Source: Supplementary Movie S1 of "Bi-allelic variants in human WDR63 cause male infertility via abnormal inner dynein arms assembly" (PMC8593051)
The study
WDR63 encodes a protein associated with the inner dynein arms, motor complexes of the sperm flagellum. The authors look for WDR63 variants in infertile men, make Wdr63-knockout mice with CRISPR-Cas9, and examine sperm number, movement, shape and flagellar structure.

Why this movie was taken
It is the wild-type control for a companion movie of knockout sperm. Sperm were collected from the cauda epididymis of adult male mice, incubated in human tubal fluid medium with 10% FBS at 37 °C for 5 min, and assessed with a Computer Assisted Sperm Analyzer (CASA). It is a single greyscale field, with no fluorescent marker described. The coloured lines and dots and the blue rectangle are overlaid graphics, apparently from the CASA software; the paper does not explain the colour code. Track lines are already drawn in the first frame. The file has 100 frames of 776 by 582 pixels; frame interval, duration and scale are not given.

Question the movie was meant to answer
Do sperm from wild-type males move, what fraction of them, and along what kinds of path?

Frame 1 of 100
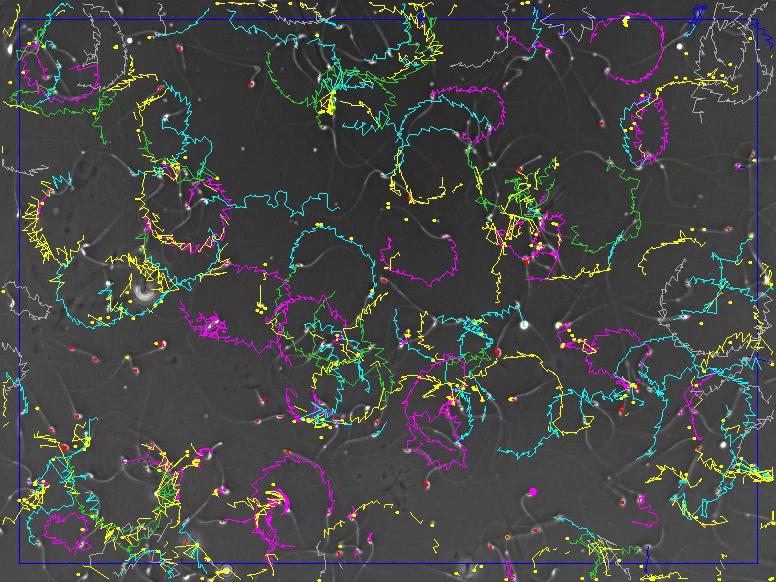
These are mouse sperm freshly released from the cauda epididymis, each a compact head pushed by a long flagellum. Inside the flagellum, dynein arms on nine microtubule doublets burn ATP, made by midpiece mitochondria and by glycolysis further along the tail, to slide neighbouring doublets. From other work, outer arms mainly supply power and beat frequency, while inner arms, with which WDR63 associates, shape and propagate the bend. Cauda sperm are stored nearly quiescent, and dilution into medium normally switches them on. This wild-type sample sets the baseline for that motor, against which loss of WDR63 can be judged.

One still cannot show beating, but the tails are caught in different curvatures, from nearly straight to strongly bowed, as expected of flagella at different beat phases. The tracks already drawn, presumably from CASA's analysis, indicate that many cells travel far: numerous paths are broad arcs or near-complete loops, suggesting an asymmetric beat, perhaps steered by the nearby glass. Their serrated edges probably record the head swinging side to side with each stroke. Other heads carry only a small mark and no path, so they are probably immotile or barely moving. Knotted tracks where sperm crowd could be thrashing in place or identity swaps between cells.

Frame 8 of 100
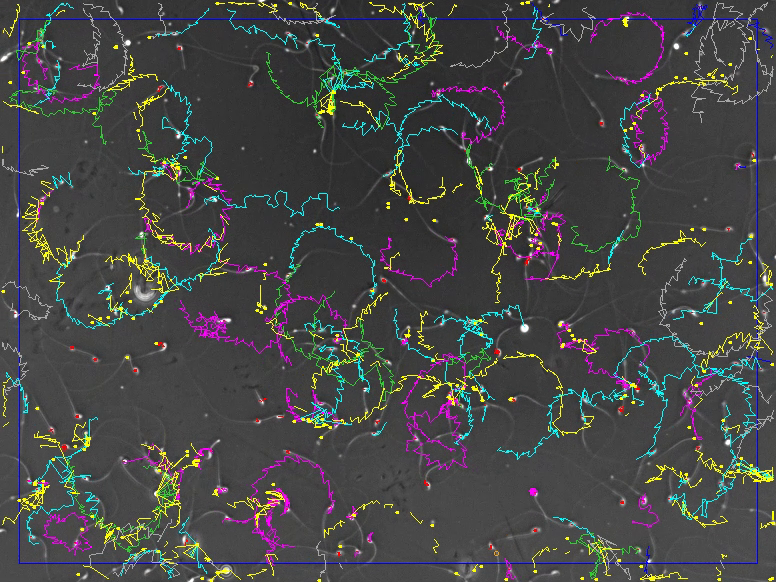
The motile sperm are beating now: their flagella swing through successive bends while the heads advance only a short way, because each stroke yields a small net displacement. The sperm at the start of the broad arc to the right of the central tangle shows this best. Its tail sweeps from a strong bow to a flatter curve while its head rocks and moves on by roughly two head lengths. Such reversal of bends probably reflects dynein activity switching between opposite sides of the axoneme.

Motility is mixed. Several heads with only a small mark, including the loose group left of centre, hold their position with little change in tail shape, supporting the reading that they are immotile, at least over this interval. Why they are inactive, whether from death, damage or incomplete activation, cannot be told here.

The drawn paths have not lengthened, and several heads sit at the start of theirs, so the tracks probably summarise the whole recording rather than distance already swum.

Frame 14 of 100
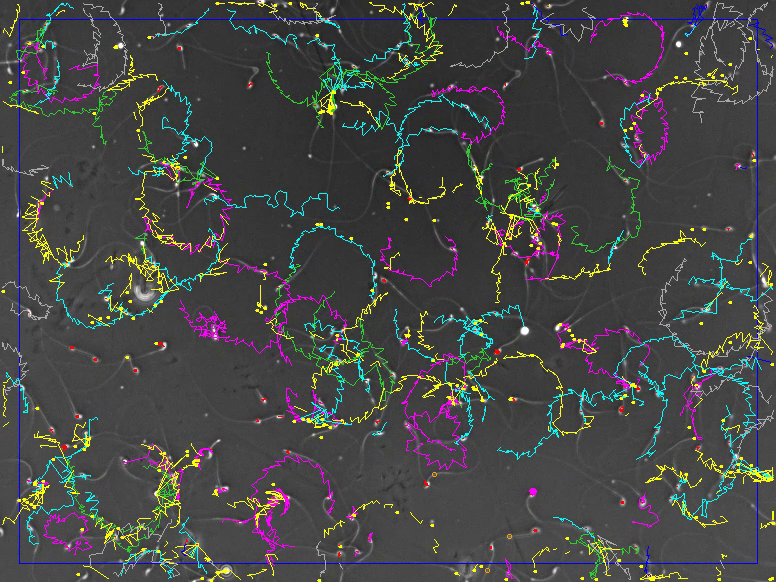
The motile sperm complete roughly one beat over this interval, and the beat visibly drives the head. In the sperm at the left end of the large arc below the pair of loops, the tail changes from a single arch to an S-shape as its bend reverses, while the head edges only slightly along the path. Two neighbours swing their heads to one side, across and partly back in about five or six frames, supporting the idea that the serrated tracks record recoil from each stroke. Another, in the upper loop, couples this wobble to steadier forward progress, so similar beating yields different amounts of travel, probably depending on waveform symmetry or surface contact.

The isolated sperm with a knotted track, left of centre, swings its head into the knot and advances little. It has no close neighbour there, which favours real thrashing over identity swapping for this cell. The inactive sperm just below it hold the same tail shape throughout, further evidence that they are not beating.

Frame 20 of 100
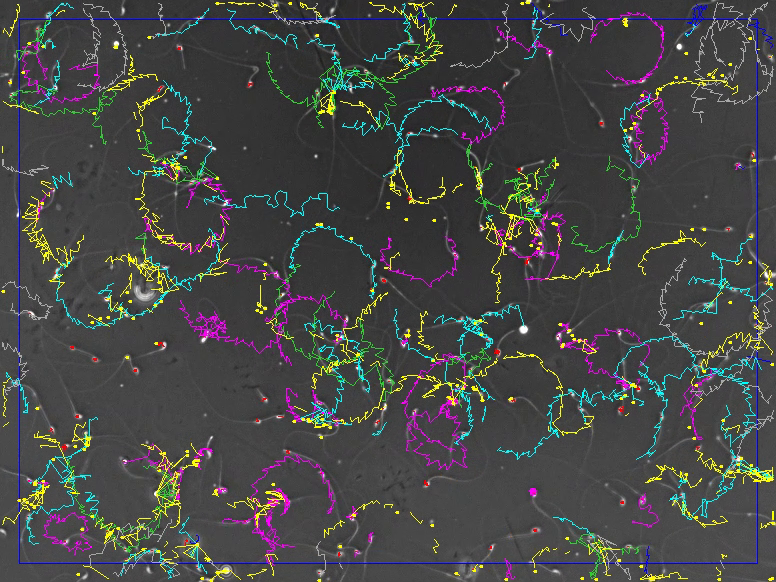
The motile sperm keep cycling through bends, and in several the beat now adds up to clear progress. The sperm approaching the central tangle from above shows this best. Its tail bows to one side, flattens as the head swings back, then bows again about four frames later, by which time the head has moved on toward the tangle. Net thrust probably comes from bends travelling tailward and pushing fluid back. If the true beat is faster than the sampling, this apparent rhythm would be too slow.

The sperm on the open U-shaped path to the left of the tangle also reverses its tail curve, and its head works down the arm of the U by about one head length. Its progress is slower than that of the large-arc sperm, which gains nearly two; waveform, beat phase or surface drag could account for the difference.

The small-mark sperm just below the tangle keeps its position. So does the one beneath the bright round body, but its tail, which reaches toward that body, bends from bowed to straight and back. That cell has not lost motility, so its head is probably stuck.

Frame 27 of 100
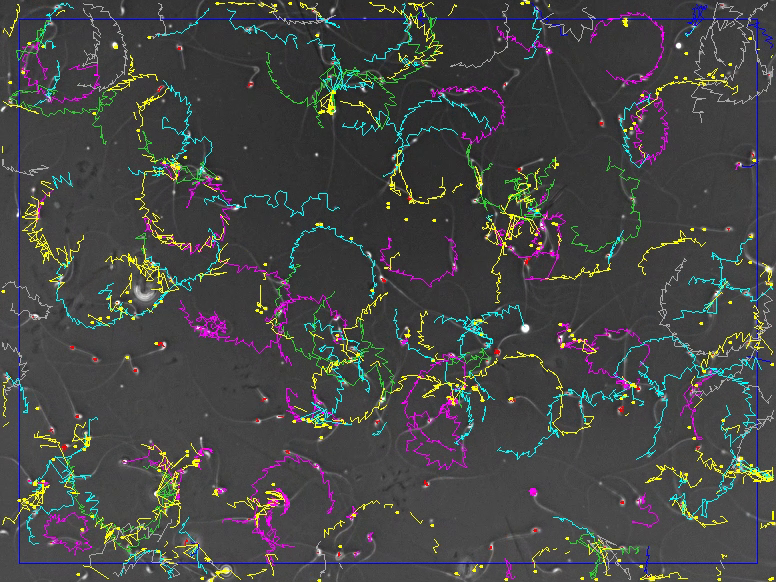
The motile sperm keep beating, and how much the head swings compared with how far it travels now separates them clearly. The sperm on the broad arc to the right of the central tangle, first described early on, swims head-first with its tail trailing, and small swings carry it slowly along the arc. The sperm on the wide zigzag path nearer the field edge swings its bright front part through a large angle and back in about three to four sampled frames, yet stays near one spot. Its bends probably push mostly sideways. Deep, asymmetric beating resembles hyperactivation, but that normally needs longer capacitation than 5 min, so surface drag or a damaged waveform is at least as likely.

Between them, one sperm holds its flagellum almost straight and its head still throughout. It shows no bend propagation, so its dynein is not generating a visible beat, though the frames cannot say whether it is dead or quiescent.

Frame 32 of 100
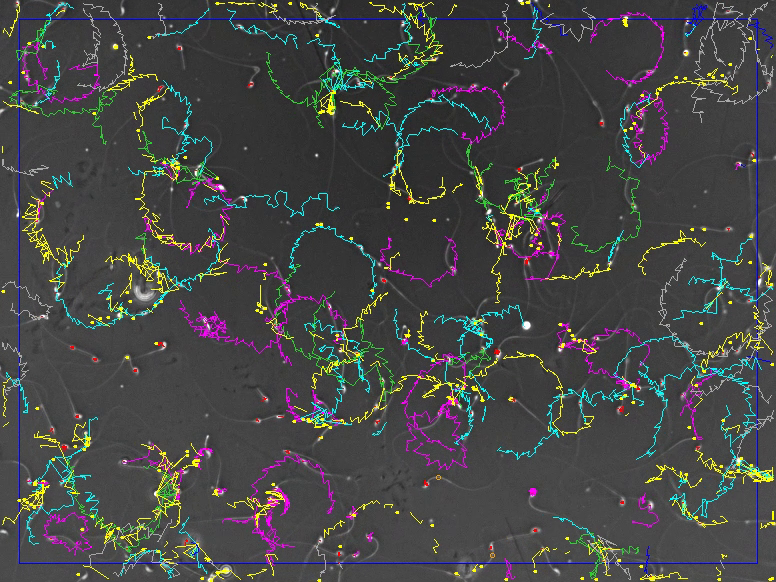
Actively beating sperm keep gaining ground in small steps, and a motile and a motionless cell now lie side by side. On the large arc left of centre, the motile cell moves about one head length up its path in five frames, its head rocking as it goes. Just beside it, a sperm keeps its head fixed and its long tail almost straight. Both share the same medium, so the difference probably lies in the cell, such as death, lost ATP or incomplete activation. Sticking to the glass alone would more likely leave some free tail still bending.

The sperm at the start of the wavy horizontal path first edges forward, then its head shifts sideways, directly showing how swing and progress combine into an uneven track. The cell entering the central tangle also keeps advancing. The U-path sperm again reverses its tail curve and gains only about half a head length, so it remains slower than these neighbours but is not stalled.

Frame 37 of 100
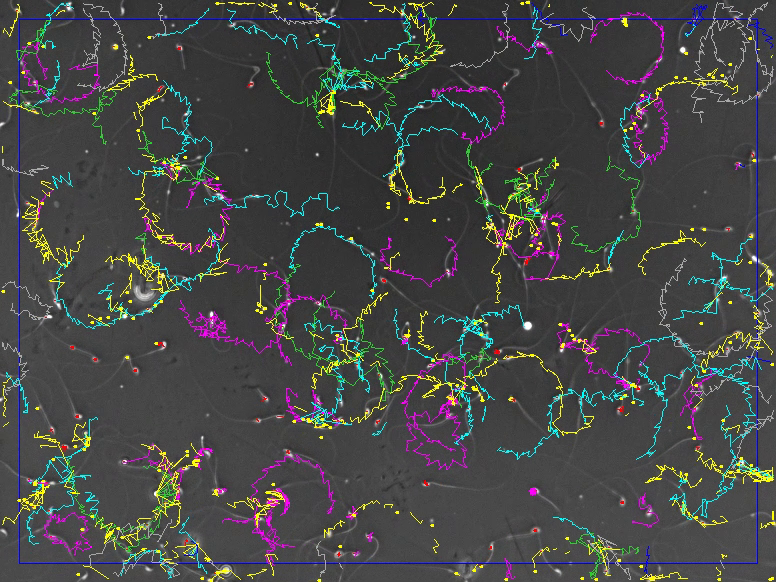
The motile sperm keep the same beat, and one now shows travel and turning together. The sperm near the crest of the loop below the large arc advances along the curve for about four frames, then its head swings to the inner side. This supports the reading that the curved tracks are real trajectories. A beat that bends more to one side would steer a cell this way, though the nearby surface could contribute.

The large-arc sperm moves more than a head length further up its path, and the one at the start of the wavy horizontal path gains as much after its sideways shift. The U-path sperm reshapes its tail and advances more slowly, by about half a head length. By contrast, the knot sperm left of centre still turns its head within the knot.

The straight-tailed cell beside the arc and the marked heads below the loop stay put. Cells thus keep their behaviours across observations, pointing to persistent differences in motor state or attachment rather than brief pauses.

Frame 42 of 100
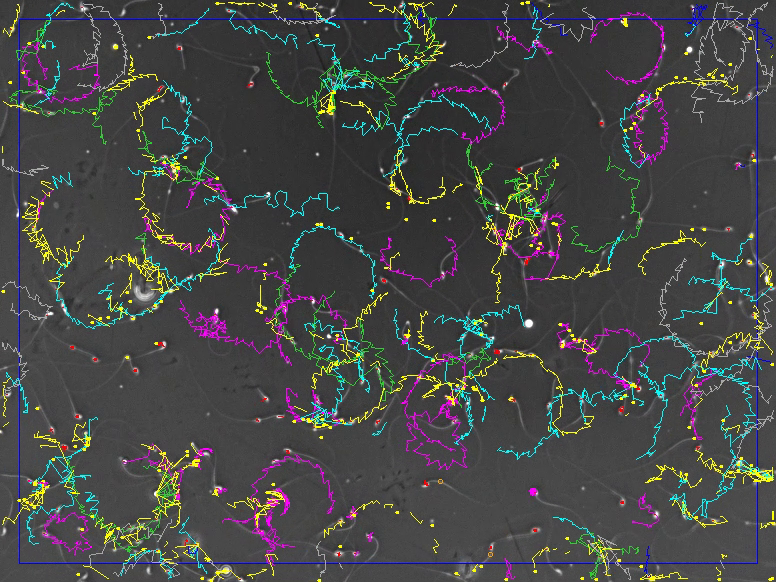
The motile sperm keep turning a repeated side-to-side beat into net gains. The sperm near the crest of the loop below the large arc continues along the curve: its head swings outward by the third frame, comes back in the next, and ends further along. Recovery of the sideways swing while the forward gain remains fits bends travelling tailward, whose sideways forces largely cancel over a cycle. The large-arc sperm also moves on toward its apex by more than a head length. The sperm on the wavy path now runs nearly straight, gaining about one head length with almost no sideways shift, so its swings come and go. The U-path sperm bows its tail again and edges a little less than a head length down its arm.

The straight-tailed cell and the marked heads below the loop remain still, although a round body near the field edge drifts noticeably. If that drift is passive, these sperm may be resting on or stuck to the glass as well as not beating, though the body could lie at another depth or be pushed by a neighbour.

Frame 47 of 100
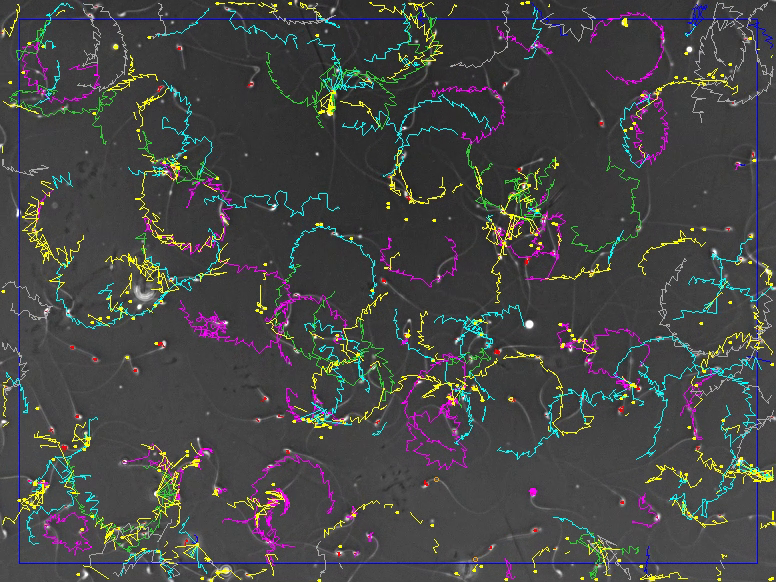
The motile sperm keep beating, and two ways of using that beat show up in this interval. The sperm near the crest of the loop below the large arc makes steady headway along its curve, so its sideways swings largely cancel and leave forward thrust. The large-arc sperm edges closer to its apex with only small head movements. The sperm at the start of the wavy path first swings its head to one side, then gains a little ground.

The U-path sperm opens its bowed tail until it is nearly straight, then bows it again within about four frames, while its head makes only a small excursion. Its bending cycle is therefore intact, and its low yield probably reflects an inefficient waveform or drag at the glass rather than stalled dyneins. On the large-toothed, star-like track, a deeply curved flagellum appears to give way to a wide head swing, consistent with large-amplitude, turning beats.

The straight-tailed cell and the marked heads below the loop remain motionless.

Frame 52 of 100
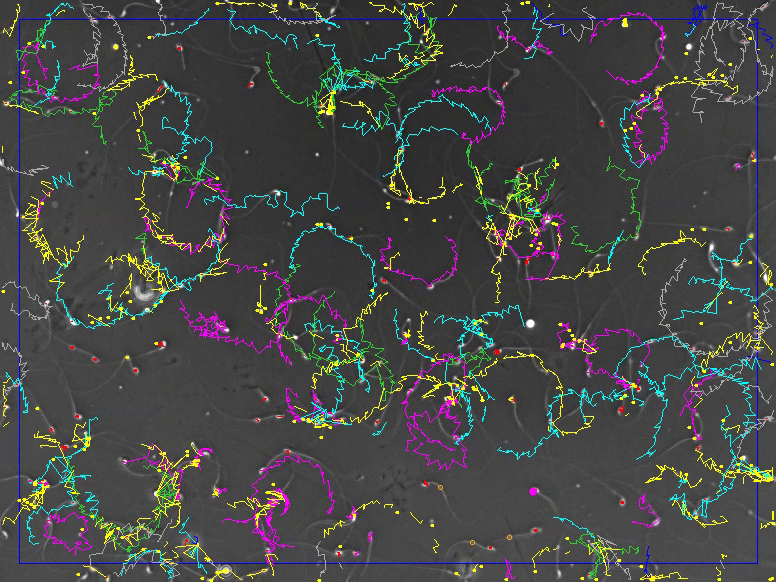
The beating sperm keep converting bends into travel with different efficiency. The large-arc sperm reaches its apex, its head rocking only slightly and its tail trailing along the curve behind. The U-path sperm reaches the bottom of its U, where its tail re-bends and the head gains about one head length, as much as the arc cell. The sperm on the wavy path instead swings its head clearly to one side over the five frames and gains little ground, so here the side-to-side phase of the beat outweighs thrust.

In the crowded loop below the arc, some heads brighten sharply for a frame or so and then dim. Mouse sperm heads are flat, so this probably means they tilt or roll as the flagellum beats, though a change of focus would look similar.

The deeply curved flagellum by the star-like track coils almost into a circle midway, then opens. It lies where two tracks meet, so my earlier assignment to the star-like track is uncertain.

The straight-tailed cell and the marked heads below the loop remain motionless.

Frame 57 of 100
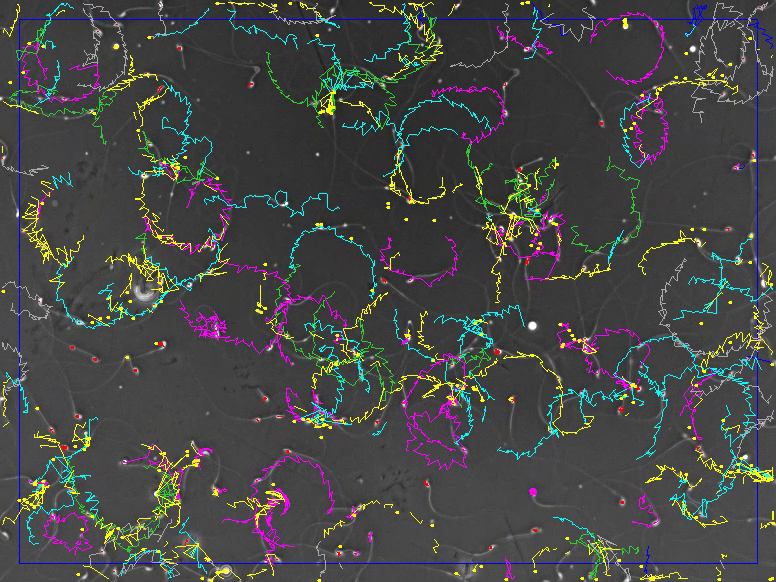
One swimmer speeds up while a tethered neighbour beats without moving. The U-path sperm surges along the bottom of its U by about two head lengths in five frames, its largest gain so far, as its tail arches and then straightens behind it. The same motor can therefore give very different travel from one stretch to the next.

Near the bright round body, the small-marked cell at the start of the inner arc keeps its head fixed while its flagellum arches midway and then flattens. Its dyneins are evidently still bending the axoneme, so head attachment to the glass probably explains its lack of travel. A small mark therefore does not reliably mean a non-beating sperm. The marked cell just below the central tangle differs: its hanging tail hardly changes, and the bending tail beside it belongs to a passing swimmer.

Two separate round bodies drift slightly in the same direction, favouring gentle fluid flow over a push from one neighbour. The fixed heads do not share this drift, which supports attachment.

The wavy-path sperm gains about one head length and the large-arc cell slightly less.

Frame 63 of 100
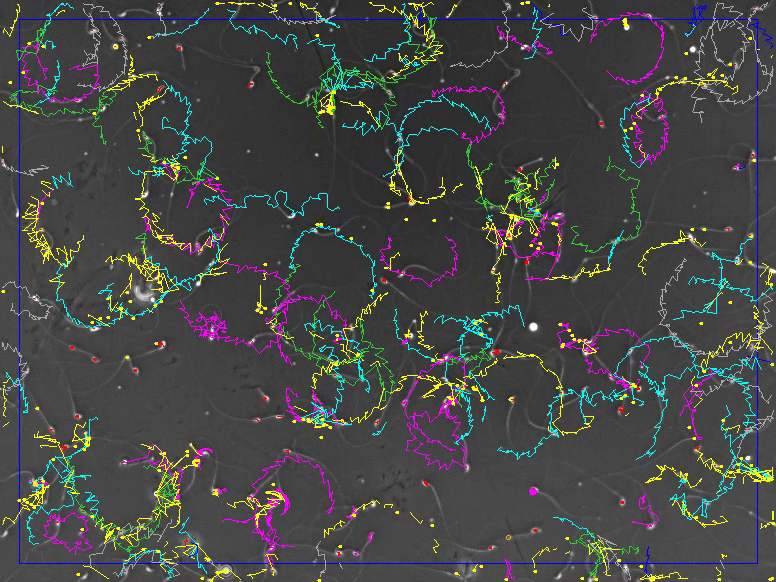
The sperm on the U-shaped path keeps up its faster progress along the bottom of the U. Its flagellum arches strongly for about two frames, then sweeps out to a flatter curve, and over the interval the head gains about one and a half head lengths. Its speed is thus uneven, perhaps because waveform or contact with the glass changes along the path.

The wavy-path sperm first gains ground, then shifts sideways with little further advance, repeating its uneven progress. By the arc's start, the small-marked head stays fixed while its tail arches and flattens again. This second sighting supports a beating cell held by its head.

The straight-tailed cell beside the large arc still shows neither bending nor displacement. Beating therefore separates it from the tethered cell, though both would score as non-travelling.

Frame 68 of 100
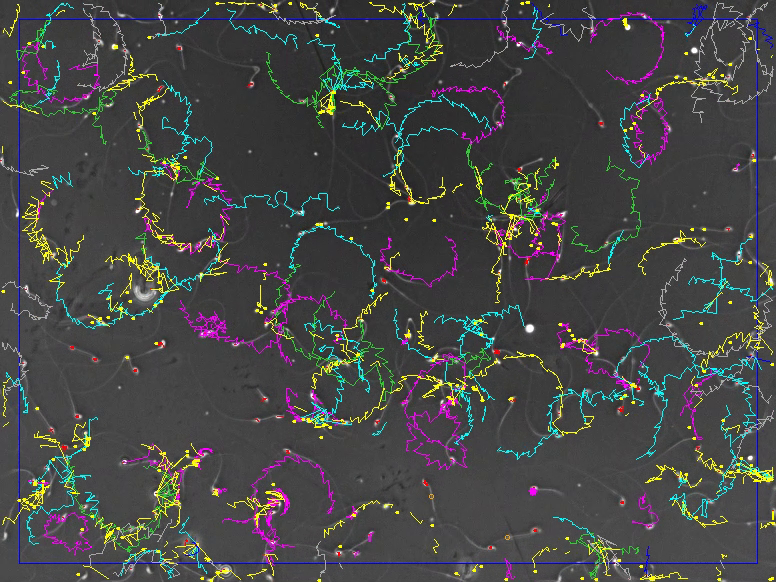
Several beating sperm show how differently the same motor can be spent. Below the large star-like track, a cell with a small mark keeps its head in place while its tail arches to one side, swings across to hang straighter within about two frames, then arches back. This is another case of active dyneins with a head probably held by the glass, so the non-travelling group contains more beating cells than the head marks alone suggest.

At the lower rim of the star-like track, a sperm sweeps its head inward along the path with its tail trailing in a curve. That track's large teeth therefore accompany circling, not just thrashing in place.

Another sperm advances head-first toward the isolated knot as its tail re-bends. Since a swimming cell can approach the knot, my argument that isolation rules against an identity swap there is weaker than I stated.

The straight-tailed cell and the marked heads below the loop remain still.

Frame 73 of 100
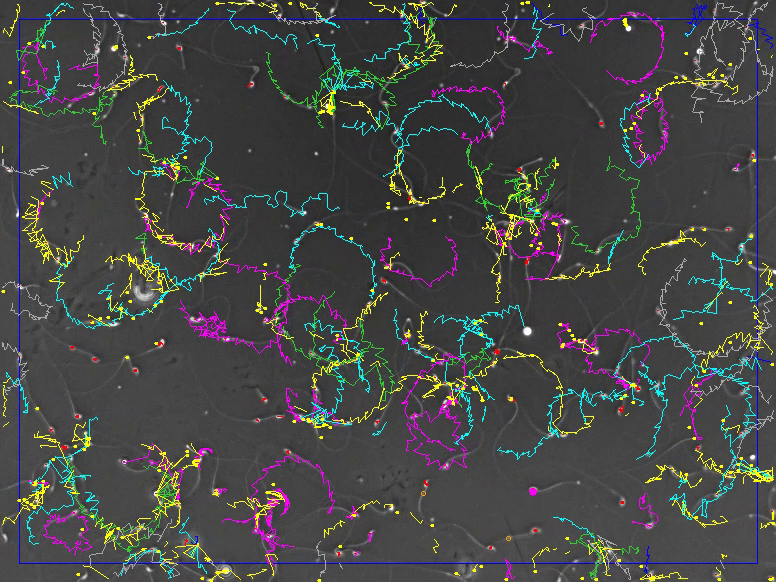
Tethered sperm are still driving full bends, and one shows how an anchored cell spends that force. In the cell below the star-like track, the front of the head stays put while the neck end swings to one side for about three frames, then crosses to the other side within one or two. The beat therefore pivots the body around a fixed point instead of moving it forward, as expected if the head tip is stuck to the glass. The small-marked cell by the arc's start also keeps its head in place as its tail bows, swings across and bows back, a third sighting of this behaviour.

The free sperm on the star-like track's lower rim swings outward, then gains only slightly along the rim, its tail curved behind it.

Two round bodies now drift in different directions, so local stirring by beating tails may explain their movement better than the uniform flow I favoured. The straight-tailed cell remains still.

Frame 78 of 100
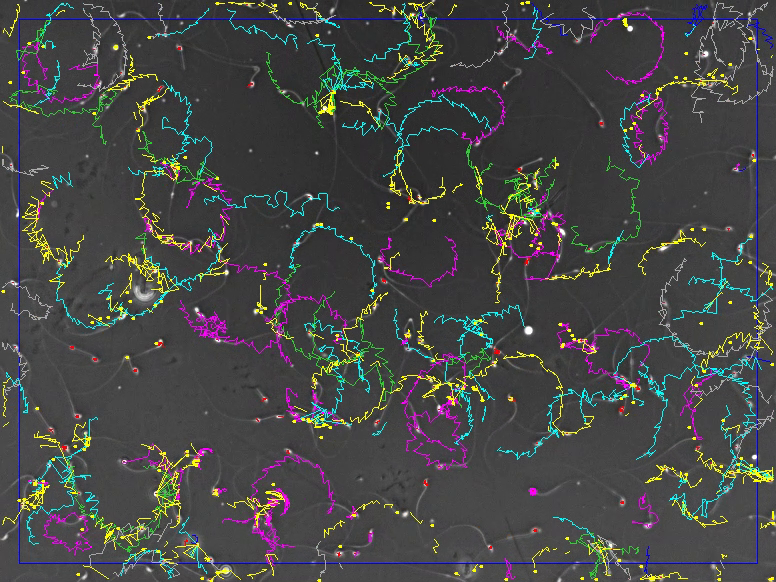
The beating sperm sustain their rhythm, and the free swimmers keep rounding their curves. The large-arc cell has passed its apex and moves most of a head length down the far limb. The wavy-path sperm makes one of its widest swings, shifting sideways by nearly two head lengths while gaining less than one forward. The U-path sperm turns at the end of the base and starts up the second arm, its tail arched behind it. All three therefore hold a curved or swinging course while still progressing.

Below the central tangle, the small-marked cell keeps both head and hanging tail nearly unchanged; the bending tails beside it belong to a passing swimmer and to the tethered cell by the bright round body. It is better counted with the non-beating cells over this interval.

The straight-tailed cell beside the arc remains rigid, and I see no still cell start beating. In other work, bicarbonate activates sperm through soluble adenylyl cyclase, cAMP and PKA. If these still cells are viable, such activation is probably either too slow for this recording or failing in them; death would look the same.

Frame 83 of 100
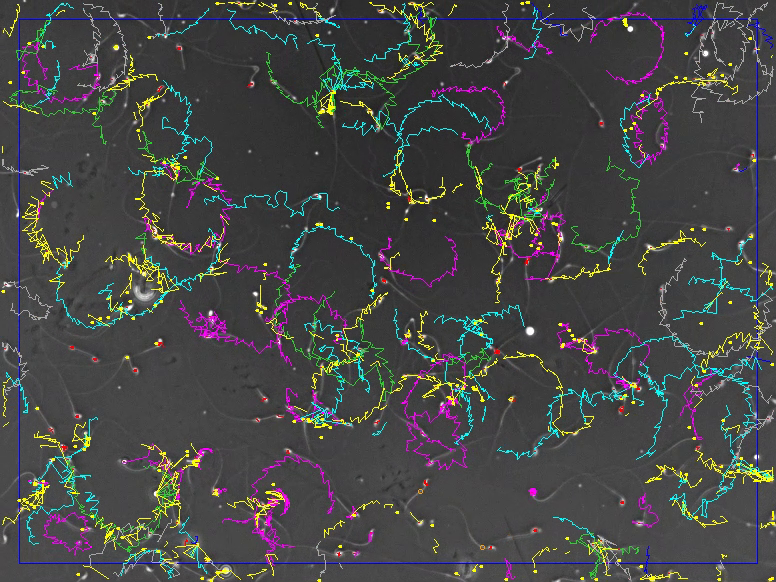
The sperm keep beating, and the same motor again gives either travel or pivoting. The large-arc and wavy-path sperm each gain about one head length over the five frames, so their strokes leave net thrust. In the isolated knot left of centre, the sperm swings its head from the outer side to the upper edge, mostly in the first frame, then stays there. Its flagellum leads back through the knot, so this swing favours real thrashing, although a swimmer that has just reached the knot's edge makes an identity swap possible too.

Just beyond the knot, another sperm swims away along a short, straight path, gaining about two head lengths. Its head looks compact and round, probably because it is tilted toward the viewer, but a flagellum trails and bends behind it, with a bright spot partway along that is probably a retained cytoplasmic droplet. Unlike the knot cell, it turns its beat into directed travel.

The marked heads below the loop remain still.

